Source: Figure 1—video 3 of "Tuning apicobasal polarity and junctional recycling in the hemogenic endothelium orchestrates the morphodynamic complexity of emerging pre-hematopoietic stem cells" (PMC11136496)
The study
The authors image living zebrafish embryos to follow the endothelial-to-hematopoietic transition (EHT), in which cells of the hemogenic endothelium leave the floor of the dorsal aorta towards the space beneath it. They ask how apicobasal polarity and cell junctions relate to this process.

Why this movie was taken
It is part of the basic description of emerging cells, in a Tg(Kdrl:Gal4;UAS:RFP;4xNR:eGFP-podxl2) embryo with no further perturbation stated. Green is eGFP-podxl2, a truncated Podocalyxin used as a marker of the luminal/apical membrane; magenta is soluble RFP filling vascular cells. Single panel, spinning disk confocal, near the boundary between the aorta-gonad-mesonephros region and the caudal hematopoietic tissue. There are 38 time points 10 min apart, starting at 55 hours post-fertilization. Scale bar 10 µm. No clock or cell labels are printed in the frames shown.

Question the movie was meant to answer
How do the shape, position and membrane marker distribution of cells at the aortic floor change over time?

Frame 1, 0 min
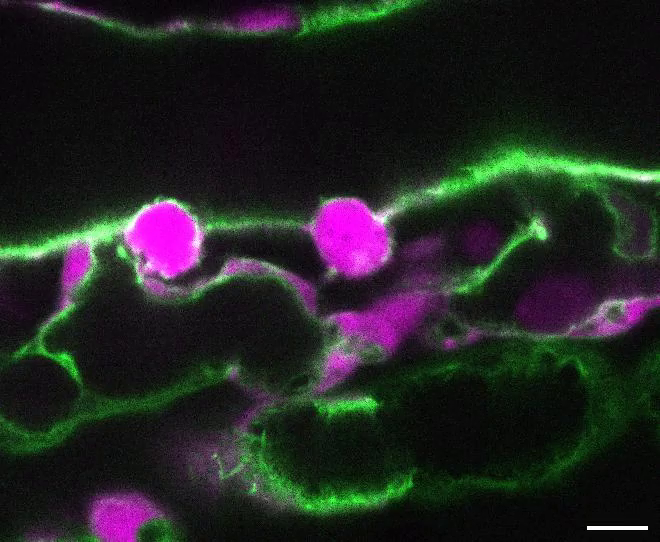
The floor of the dorsal aorta is a flow-exposed endothelium containing hemogenic cells, and some of these leave without opening the vessel. From work in zebrafish, an emerging cell keeps contact with its endothelial neighbours until the very end, while the junctional ring around its lumen-facing opening narrows and closes (PMC6105311). It exits away from the lumen into the sub-aortic space, then can enter the underlying veins to seed hematopoietic niches. Cytosolic RFP shows cell shape, while eGFP-podxl2 tests whether an emerging cell keeps a distinct luminal membrane domain or loses that polarity.

At 55 hpf, the aorta has a wide open lumen, and its flat endothelial cells carry podxl2 along the roof and floor. Two strongly RFP-filled cells, each about 12 µm across, interrupt the floor. They are already round and dome 3-5 µm into the lumen, while most of their bodies lie below the floor line, so they are probably well into emergence. Podxl2 outlines the left cell strongly and the right one more faintly. In this plane the lumen-facing domes are almost twice as bright as the undersides, where a few podxl2 spots also sit. Some luminal bias may therefore remain, without a sharply restricted apical domain. The left cell nearly touches the thin wall of a vessel below, where podxl2 lines several venous or plexus lumens. One frame cannot establish either cell's origin or direction of movement.

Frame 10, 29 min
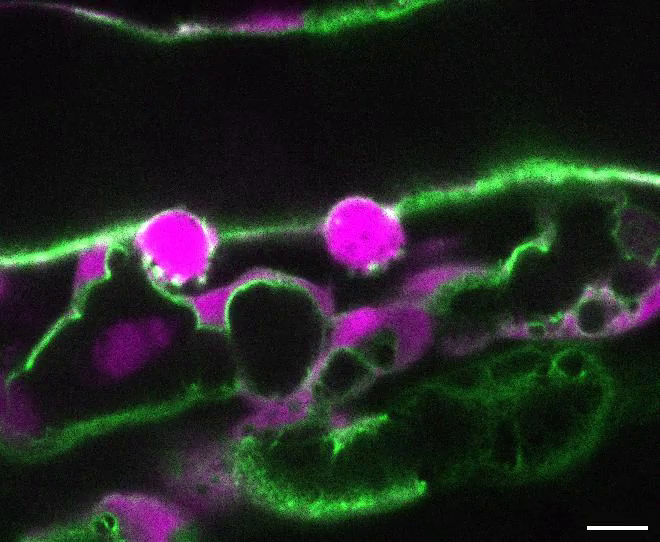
The two round cells stay lodged in the aortic floor and do not drop out of it, but podxl2 shifts towards their abluminal surfaces. The left cell has small podxl2-positive bumps facing the sub-aortic space by 10 min, and by 29 min a row of bright ones. Its underside is now brighter than its lumen-facing rim, which has dimmed by about a third while the neighbouring floor has not. The right cell gains a patch low on its flank at 19 min, then a few bumps beneath. These are probably blebs or short protrusions made as the cells work free of their neighbours, though vesicles just under the membrane could look similar. The left cell is thus losing what luminal bias it had, by redistribution or by a small change of plane. The floor between them remains continuous, so the aorta stays sealed.

Below, the vessel endothelium remodels faster. Its RFP-filled cell thickens under the left cell, and by 29 min podxl2-lined walls surround a separate rounded lumen, suggesting partitioning, although plane drift could contribute. Weakly RFP-positive bodies inside the lumens are probably blood cells passing through.

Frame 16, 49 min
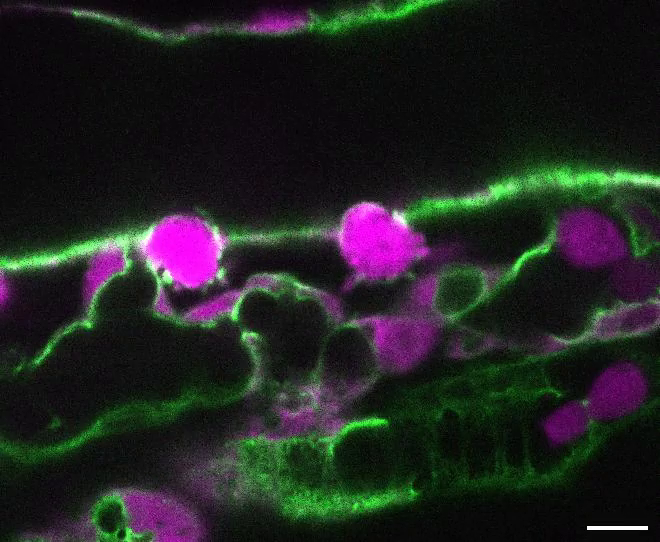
The right cell now breaks its round shape, while staying in the aortic floor. At 39 min it is still nearly spherical with a few small podxl2-positive points underneath; by 49 min its body has elongated obliquely into the sub-aortic space, and short RFP-filled protrusions extend from its lower flanks. Near its upper flank, a bright podxl2 spot persists where it meets the neighbouring floor endothelium, and the cell surface begins to indent there. This is probably a remaining attachment, around which the cell deforms as actomyosin and protrusive activity pull it abluminally, though no junction marker is present to prove it. The left cell remains round, but its abluminal bumps are now more finger-like. Podxl2 on its lumen-facing rim has fallen to roughly half the level on its underside, so the marker is now stronger abluminally. Its net displacement is negligible, so detachment is slow compared with this surface activity.

The plexus keeps remodelling: the rounded lumen between the two cells becomes lobed, and a small podxl2-lined lumen appears near the right cell. Rounded RFP-positive cells newly present beyond the right cell probably arrived through the vessels.

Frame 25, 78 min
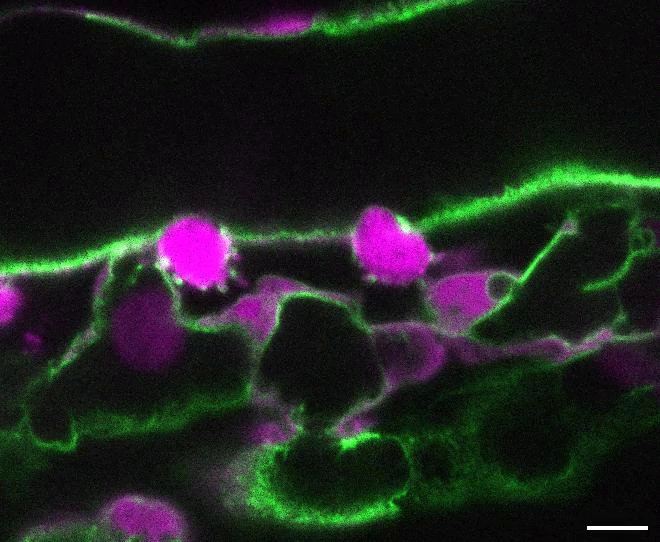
The plexus beneath the aorta is joining its lumens, while the two emerging cells stay anchored in the floor. The lobed lumen between them loses its inner partitions from 58 min and is one large cavity by 68 min. By 78 min it seems to open through a narrow neck into the vessel below, flanked by RFP-filled endothelium. The endothelial walls have probably fused or retracted, which would connect the channels for flow, although some of this could be plane drift. The wall that appeared by 29 min between this cavity and the channel under the left cell is still there, so that partition has lasted while others break down.

The right cell is not sinking steadily. It flattens at 58 min, then bulges into the aortic lumen again by 68 min, folding around the persistent podxl2-rich contact with its neighbour. Its longer basal protrusions mostly retract, suggesting repeated contractility against an attachment that still holds. The left cell stays round and keeps renewing its abluminal bumps. A weakly RFP-positive cell, probably a blood cell, lingers in the lumen beneath it at 68 and 78 min.

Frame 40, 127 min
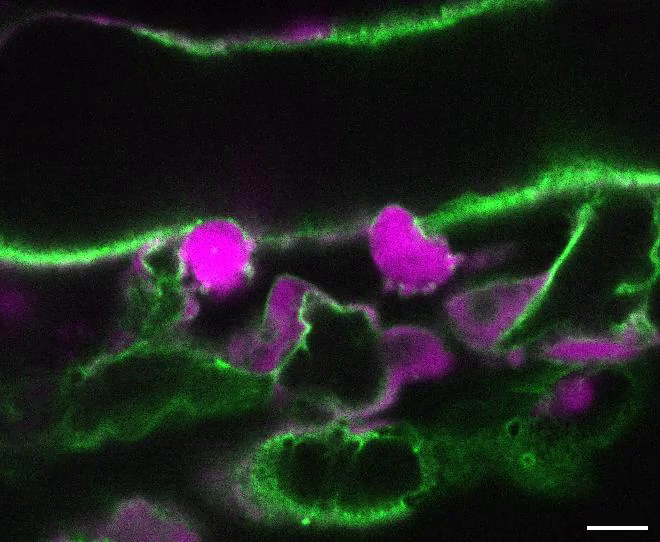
The right emerging cell stays caught at its neighbour and folds further around that contact. It shortens and rounds somewhat at 94 and 104 min, then by 127 min forms a bean shape, with one lobe in the aortic lumen and the other below the floor. The podxl2-rich contact stays bright but stretches from a compact patch into a narrow band along the notch, and it now lies nearer the top of the cell than at its flank. The neighbour's edge is probably advancing over the cell, or the cell is pulling itself under that edge, but it has not released. The left cell remains round and embedded, its abluminal bumps still turning over.

The plexus deforms around them. The channel arm beside the left cell narrows, leaving its walls crowded together by 104 min, by collapse or by leaving the plane. The neck I described at 78 min is closed by about 90 min, so that opening was transient in this plane. Probable blood cells still occupy the central lumen at 104 and 110 min, implying connections elsewhere. Its flanking endothelial cell thickens, briefly shows a podxl2-lined vacuole or membrane infolding at 110 min, then its luminal membrane wrinkles, suggesting contraction or membrane trafficking.

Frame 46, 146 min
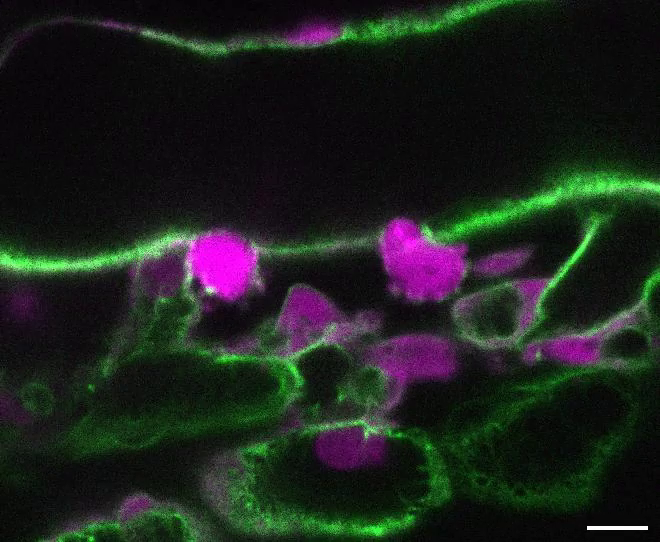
The right emerging cell shifts more of its body out of the aorta while still held at its neighbour. By 146 min its luminal lobe has shrunk to a narrow knob and the larger lobe, still edged with small blebs, lies below the floor. The podxl2-rich contact in the notch stays bright throughout, so this attachment has not visibly weakened. The luminal knob still faces the aorta across about 5 µm, between the neighbour's bright edge on one side and thinner floor on the other. The cell is probably squeezing past a persistent junction, with contractility driving cytoplasm abluminally. The left cell barely moves relative to the floor, keeping a podxl2 patch on its lower flank.

The plexus remodels faster: its central lumen rounds up and smooths by 136 min, then shrinks sharply by 146 min beside a small podxl2-lined compartment. An RFP-filled endothelial cell near the right emerging cell shows a sharp podxl2-lined cavity at 136 min, which has lost definition by 146 min. It could be a vacuole or a lumen crossing the plane. A probable blood cell appears in the lower vessel.

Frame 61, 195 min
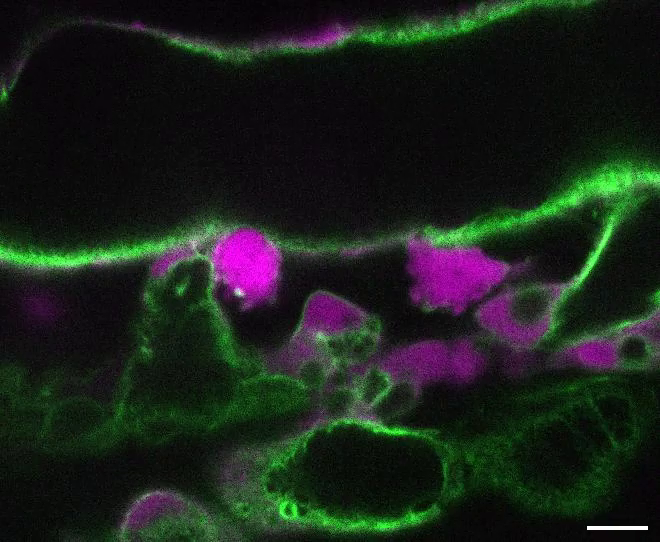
The neighbours close over the right emerging cell, its clearest progress so far. It still folds around the neighbour contact at 156 and 169 min, with a lumen-facing stretch about 5 µm wide. From 179 min the knob is pinched to about 2 µm between the two floor edges, and by 195 min nearly the whole body lies beneath the floor with a flattened top and no podxl2 gap above it. The bright notch has merged with the endothelium now running along its upper edge. In other zebrafish aortas the lumen-facing distance also stalls, then falls steeply once near 2 µm (PMC6105311). The cell's top still touches the floor, so release is unproven. Its ragged basal edge and tapered flank suggest active protrusion. The left cell stays round, with some podxl2 still basal, but its dome into the lumen is now only about 2 µm high, against 4-5 µm at the start, so it too is sinking, slowly.

Plexus lumens inflate and collapse within about 10 min: two smooth cavities at 179 min become clustered podxl2-lined compartments by 188 min. Pressure-driven membrane infolding or vacuole fusion could do this, as could plane drift. The channel arm beside the left cell reopens, so its earlier narrowing was reversible.

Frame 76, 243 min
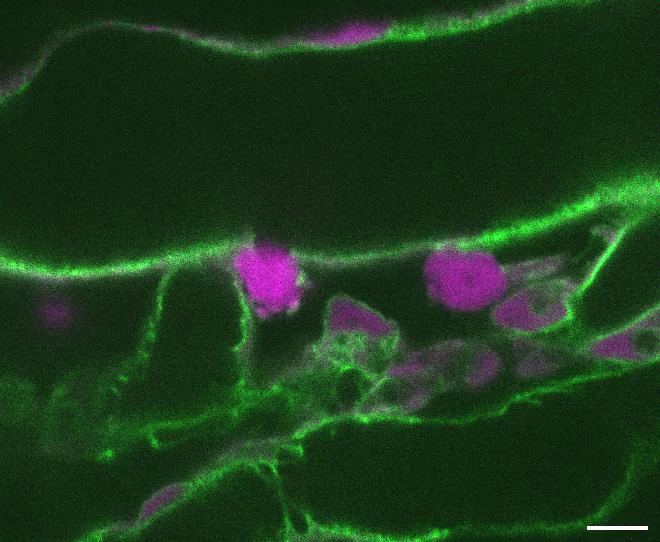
The right emerging cell now rounds up beneath the aortic floor. A small RFP-filled shoulder still reaches the floor line through 234 min, then by 243 min its top is nearly flat. Its basal edge stays ragged with blebs through 227 min, then smooths by 243 min. Probably the tension of squeezing past its neighbour has eased and cortical contractility restores a sphere. The floor endothelium runs unbroken above it, supporting closure, but the cell still touches the floor, so full release is unproven. The left cell is at an earlier step. A stretch of its top 5-6 µm wide, flanked by podxl2-lined floor, faces the lumen with almost no podxl2 by 234-243 min, and its dome flattens at 243 min. It still renews podxl2-positive abluminal blebs.

The lower vessel enlarges by joining lumens: the partition between two cavities thins to fine membranes by 221 min, fades at 227 min and is gone by 234 min. This ordered sequence favours real wall regression over plane drift. Beside it, thick endothelium becomes foamy with podxl2-lined compartments at 234 min, then leaves thin strands between two lumens, probably as vacuoles or folds coalesce. The channel arm beside the left cell widens, and probable blood cells occupy it briefly at 227 min. Background rises everywhere at 243 min, so it does not indicate more podxl2.

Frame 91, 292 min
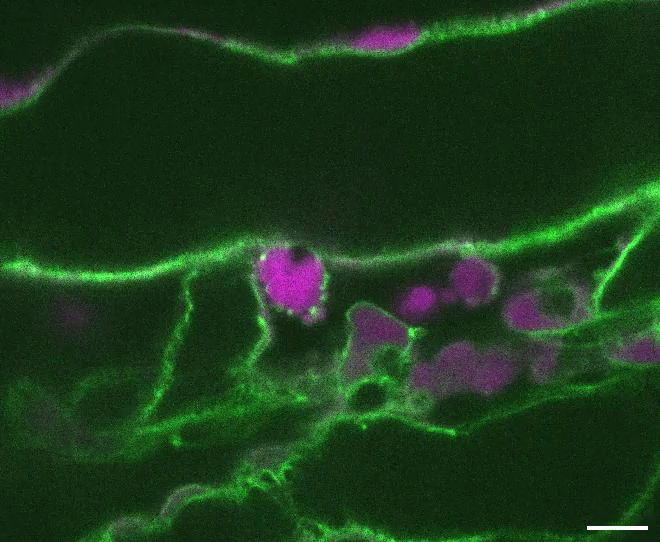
The left emerging cell's lumen-facing membrane folds inward as its opening in the floor narrows. Its bare top, about 5 µm wide, is already concave by 263 min. At 292 min the dent is a deep, narrow notch and the opening between the podxl2-lined floor edges is down to 1-2 µm, with podxl2 spots around the cell's flanks. The neighbours are probably drawing together over it, as they did over the right cell, although a change of plane could contribute. The dent itself has no bright podxl2 lining, so it does not look like a retained apical domain.

The right emerging cell stays about 12 µm across and blebbing beneath the closed floor through 286 min. By 292 min it is an 8 µm RFP-filled body joined by a thin bridge to a second rounded body of about 5 µm in the sub-aortic space. The cell may be squeezing cytoplasm into a large protrusion; division, fragmentation or a tilt out of the plane would look similar, and the small combined area suggests part lies outside it. In other embryos, emerging cells make large protrusions before release and some divide in the sub-aortic space (PMC6105311). The remaining body still sits close to the floor, so release is unproven.

Below, podxl2-lined cavities swell to smooth lumens at 266 min, then break into small compartments by 276 min, repeating the earlier inflation and collapse. A probable blood cell crosses the lower vessel at 286 min.

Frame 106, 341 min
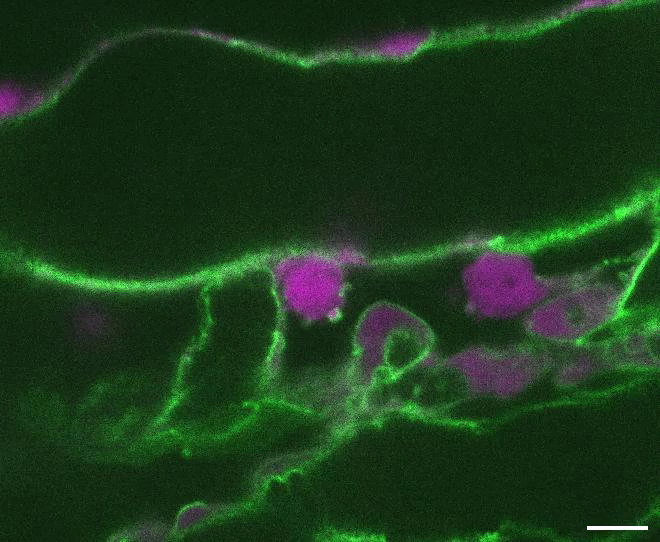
The aortic floor closes over the left emerging cell. Podxl2-lined endothelium runs without a gap above it by 302 min, and the luminal dent becomes a small hollow beneath this cover, still present at 331 min and gone at 341 min. Its neighbours have probably met over the narrowed opening, trapping a pocket that is then refilled or internalised; the hollow lacks a clear podxl2 rim, and plane drift remains possible. Its abluminal podxl2 bumps thin out into one bright cluster at the lower flank, perhaps as blebs merge. A small RFP-positive extension appears along the floor at 341 min, from this cell or a neighbour.

The right emerging cell is a single rounded body again by 302 min, but only about 10.5 µm across, and it regains its former 12 µm gradually, by about 331 min. The second body dims over the same period, so the cell probably retracts a protrusion or moves back into the plane, rather than migrating away. It still blebs and touches the sealed floor.

Below, small cavities rebuild into a smooth lumen by 331 min; at 341 min, an RFP-filled endothelial cell curves around a podxl2-lined cavity. Probable blood cells pass intermittently, consistent with continuing flow.

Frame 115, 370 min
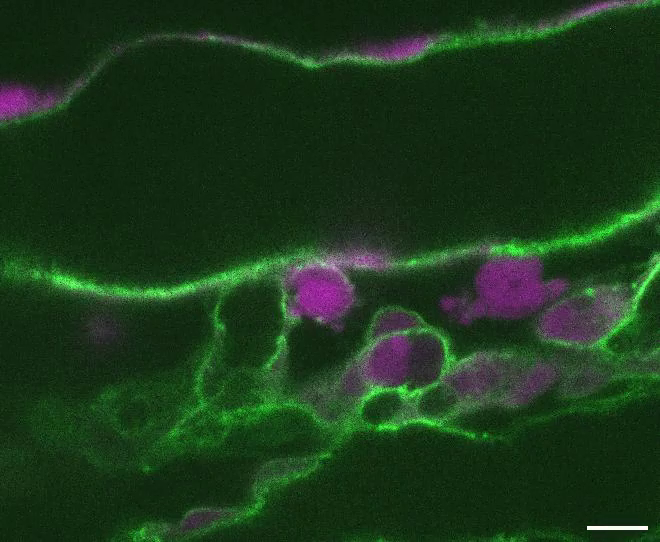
The right emerging cell turns protrusive again beneath the closed floor. It stays compact at first, a separate RFP-positive body appears beside it at 360 min while its main body looks smaller, and by 370 min it bears a lobed, beaded process on that side and a shorter one opposite. These are probably exploratory protrusions preceding migration, but its flattened top still touches the aorta.

The left cell keeps blebbing, with abluminal bumps RFP-filled by 351 min, supporting true blebs over vesicles. The floor stays continuous above it, and from 351 min a clear podxl2-positive band lies between its RFP-rich body and the lumen. By 370 min that body looks smaller and more separate from the floor. The cover therefore persists, although whether the band is the cell's own membrane or its neighbours' cannot be told. The RFP-positive extension noted at 341 min persists along the floor as a flat strip, more likely a neighbouring endothelial cell.

In the plexus, small cavities give way to a large lumen at 360 min; by 370 min a podxl2-lined lumen holds a rounded RFP-positive body, probably a blood cell. Another probable blood cell passes through the lower vessel at 360 min. Both emerging cells thus end the movie covered but still beside the aorta, without visibly entering these vessels.

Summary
Hemogenic cells leave the aortic floor abluminally while neighbouring endothelium keeps the vessel sealed. Here two RFP-filled cells were already round at 0 min and were covered by the floor at different times. The right cell deformed from 49 min around a podxl2-rich contact with its neighbour. It bulged back into the lumen at 68-78 min, became bean-shaped by 127 min, and at 146 min kept only a luminal knob. Its lumen-facing stretch, about 5 µm wide until 169 min, closed by 195 min. It was round by 243 min, reversibly lost in-plane size at 292 min, and protruded again by 370 min. The left cell sank more slowly, renewing abluminal blebs. Its top was almost bare of podxl2 by 234 min, was dented from about 263 min, and was covered between 282 and 302 min. The dent became an enclosed hollow, gone by 341 min. Actomyosin contractility and junction remodelling probably drive this. Meanwhile, plexus endothelium repeatedly reshaped its lumens. Neither cell was seen moving away or entering a vein.

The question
The movie answers partly. Both cells go from doming into the lumen (0 min) to lying beneath a continuous floor: the right by folding at a contact (78 and 146 min), the left while staying near-spherical until its top dents (263-331 min). Podxl2 is stronger on the luminal than the abluminal rim at 0 min, but this bias is not sustained. In the left cell it reverses by 29 min, and the lumen face is almost bare at 234-282 min. In the right cell, luminal and abluminal levels are similar from 58 to 127 min. Podxl2 persists at the neighbour contact and in abluminal blebs. This suggests weak or declining apicobasal polarity. The movie does not show how the cells rounded up or how polarised they were before. A single plane could miss a small apical domain, full release is unproven, and changing background and RFP brightness limit intensity comparisons.

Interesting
1. In both cells a lumen-facing stretch of about 5 µm holds, then closes within 20-30 min. The right cell meanwhile folds for over 100 min around one podxl2-rich contact, which moves from its flank to its top. The neighbour's edge may slide over the cell, and a last junction may set the pace. In earlier work the lumen-facing distance also stalls before collapsing near 2 µm (PMC6105311). I am fairly sure of the closure in this plane, less of the contact's function. Label ZO-1 or JAM proteins in volumes, then cut the contact by laser.

2. The left cell's podxl2-bearing blebs form mainly abluminally, and strengthen as its luminal rim dims (0-49 min). They could reflect locally weak cortex attachment, or membrane redirected from a lost luminal domain. I am fairly sure of the blebs, unsure of the cause. Image cortical actin and myosin at second-scale intervals, and mosaically inhibit myosin or ezrin.

3. Plexus endothelium repeatedly swells, partitions and collapses podxl2-lined cavities (146, 292 and 370 min), and a wall regresses at 221-234 min. It may be remodelling lumens by vacuole fusion, possibly making routes for emerging cells. The changes are clear, but plane drift could explain some. Use rapid volumes, a circulating tracer and altered flow.

